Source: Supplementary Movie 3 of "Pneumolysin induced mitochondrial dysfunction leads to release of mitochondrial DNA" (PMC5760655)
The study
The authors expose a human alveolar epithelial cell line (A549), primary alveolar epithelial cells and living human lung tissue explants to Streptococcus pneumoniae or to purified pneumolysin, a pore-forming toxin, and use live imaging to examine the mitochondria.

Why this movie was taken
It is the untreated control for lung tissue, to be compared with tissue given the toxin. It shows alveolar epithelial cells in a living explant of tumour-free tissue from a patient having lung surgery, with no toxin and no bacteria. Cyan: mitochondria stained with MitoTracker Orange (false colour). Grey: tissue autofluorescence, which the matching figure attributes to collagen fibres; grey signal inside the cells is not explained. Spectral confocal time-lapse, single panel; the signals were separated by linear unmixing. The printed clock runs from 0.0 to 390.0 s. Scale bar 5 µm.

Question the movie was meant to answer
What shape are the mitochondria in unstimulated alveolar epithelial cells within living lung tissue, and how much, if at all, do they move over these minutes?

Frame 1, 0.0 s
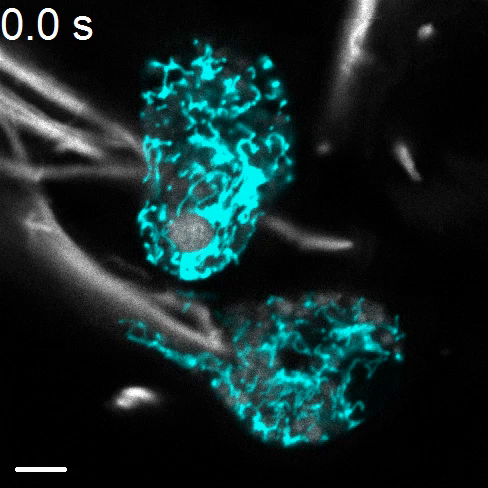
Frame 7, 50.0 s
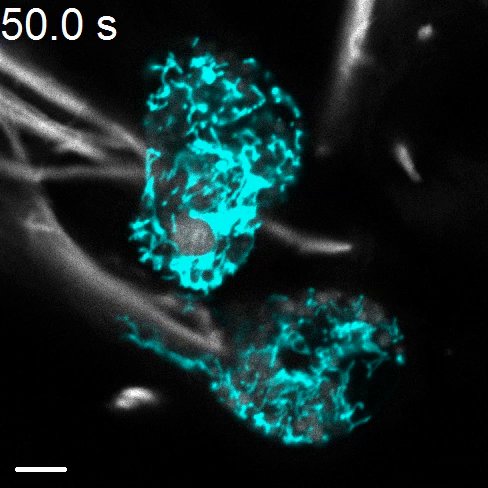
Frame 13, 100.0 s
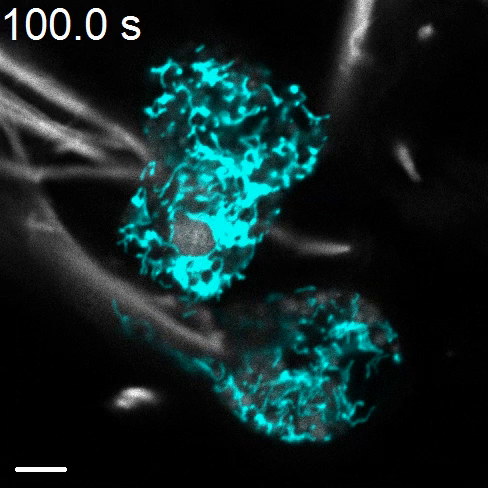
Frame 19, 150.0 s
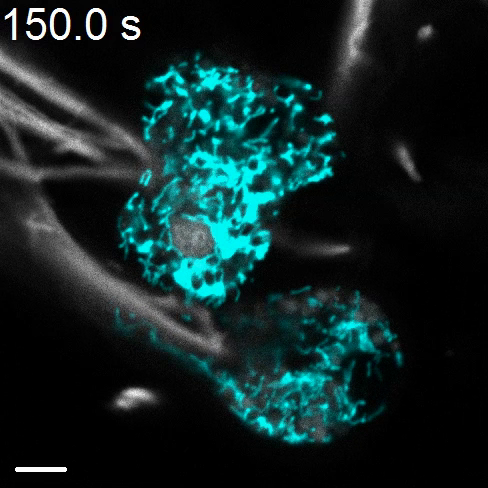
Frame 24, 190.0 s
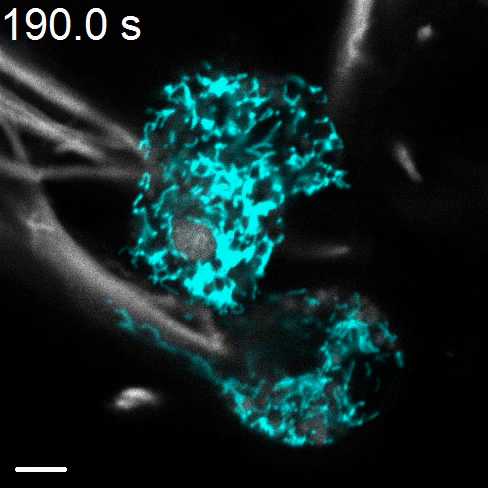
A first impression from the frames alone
A supposed resident epithelial cell extends and withdraws a flank within minutes, as a motile cell would. The flank bulges, sharpens to a point by 100 s, becomes blunt, reaches furthest near 200 s (about 4-5.5 µm), then withdraws about two-thirds by 310 s. The neighbour a few micrometres away keeps its outline, so drift of the whole tissue does not explain it. A resident alveolar epithelial cell would normally be expected to be quieter. The cell could be an alveolar macrophage, an epithelial cell loosened by slicing, or a contractile type II cell. If it is a macrophage, the untreated baseline for mitochondrial movement mixes two cell types. Tilt through the optical plane contributes to an unknown extent.

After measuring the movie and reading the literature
Lung cell pushes out one side, retracts it
In untreated human lung tissue, one cell labelled epithelial pushes a side out by about 4-6 µm and pulls most of it back within about five minutes, as a motile cell would, but nothing in the movie shows which cell type it is.

The first reader's observation is real for one cell, once, in one movie. The right side of the upper cell moves outward for over three minutes, by about 4.4 µm on average and 6.1 µm at the furthest point, then withdraws by about two-thirds by 310 s. Fixed landmarks shift by at most 0.2 µm. The neighbour's right edge stays within 0.2 µm over the same period, although its interior changes as a hollow opens.

Three things the interpretation needs cannot be tested here: depth, because only one plane was recorded; cause, because no inhibitor was used; and cell type, because no marker was used.

Focus is the serious rival. The plane drifts, shown by a fading fibre, and a steady sweep through a fixed bulge could look like out-and-back motion. The best evidence against it is that the same mitochondria travel both ways: 38 of 42 and 60 of 67 tracked patches move outward, then 88 of 93 move inward, and few are lost. Unbroken kymograph tracks agree. The microscope was refocused during frame 40, and the edge changed by only 0.1-0.7 µm. That test is limited: the flank was already mostly withdrawn, and the new plane matches no earlier plane well. I put real deformation at about 80%, with some focal contribution likely.

The motion is broader than one flank. The section grows by a fifth and shrinks again, the left side also bulges and returns, and the inclusion moves 2.2 µm in 310 s.

The paper already says that untreated tissue shows 'moving alveolar epithelial cells' but measures nothing of this, and the Methods describe no tissue cell marker. Mouse epithelium in slices moves under 2 µm net in 8 h in adults; mouse lung macrophages move at 0.2-1.0 µm/min, which fits this cell's inclusion. Large autofluorescent cells in human lung are often read as macrophages. Against that, attached macrophages have been called sessile, and an epithelial cell disturbed by surgery might also move. I lean to macrophage, about 55%, by inference only.

What remains is modest: in this cell, mitochondrial displacement includes micrometres of whole-cell movement, which should be subtracted before judging mitochondrial motility. The paper's quantified motility is from A549 cells and is not affected. The one other tissue time-lapse, with toxin, shows no matching cycle but changes its own edges by 1-2.4 µm and is a poor control.

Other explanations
1. Rigid or static cell swept by focus drift, or tilting: about 14% as main cause, and some contribution is likely. A steady sweep through a fixed bulge can give an out-and-back outline. Against: patch persistence of 85-97% per 80-100 s window with coherent reversal. Needs a z-stack.
2. Tissue drift or fibre pulling: about 4%; landmarks stay within 0.06-0.2 µm before the refocus.
3. Threshold, dye or bleaching effect: about 2%; four thresholds agree.
As to identity, within real motion: 4. epithelial cell loosened or stressed by excision, or a contractile type II cell, about 40%; compatible with the authors' label, no marker. 5. Ordinary resting epithelium is disfavoured by mouse slices (under 2 µm net in 8 h), but net displacement over hours does not exclude brief shape change.

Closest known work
PMC5760655 (source, opened): same movie, 'moving' cells; no shape change, rate or identity test.
PMC11603200 (nearest outside, passages opened): mouse lung macrophages in vivo; most migrate at 0.2-1.0 µm/min, 16-28% sprawl or pirouette in place. This cell's inclusion moves about 0.4 µm/min to 310 s. Different species, label and resolution.
PMC6414680 (passages opened): mouse slices; P14 and adult epithelial migration minimal, 1.52 and 1.82 µm mean net in 8 h; one cell extension of 1.29 µm/h, about 70 times slower than this edge. Not human and different time base.
PMC12890529 (passages opened): alveolar macrophages in mouse, pig and human lungs called sessile (no movement after hyperinflation); counts against assuming a macrophage crawls.
PMC8311669 (passages opened): human lung cells of 10-30 µm with autofluorescent cytoplasm read as likely macrophages.
PMC7056993 (abstract only): mouse alveolar macrophages move actively in culture.
Burgstaller 2015 (macrophages in living human slices), cited by PMC6414680, was not opened and may be closer.
Left as new: only the measured cycle in one human explant cell.

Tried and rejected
Using the rod's brightness as a depth gauge to argue that the same plane was revisited without the bulge: withdrawn, since the plane after refocus matches no earlier one. My earlier statement that Movie 4's edges hold within about 1 µm: withdrawn, as row-wise edges change by 1-2.4 µm. Radial edge from a fixed centre: broken by internal gaps. Overlap scores: upper cell 0.65, but neighbour 0.52 through its opening hollow; not used. Growth of the inclusion from 4.2 to 4.8 µm coincides with the refocus, so is a focal effect. Flow across the refocus discarded. Faint cyan threads above the cell from 230 s not identified.

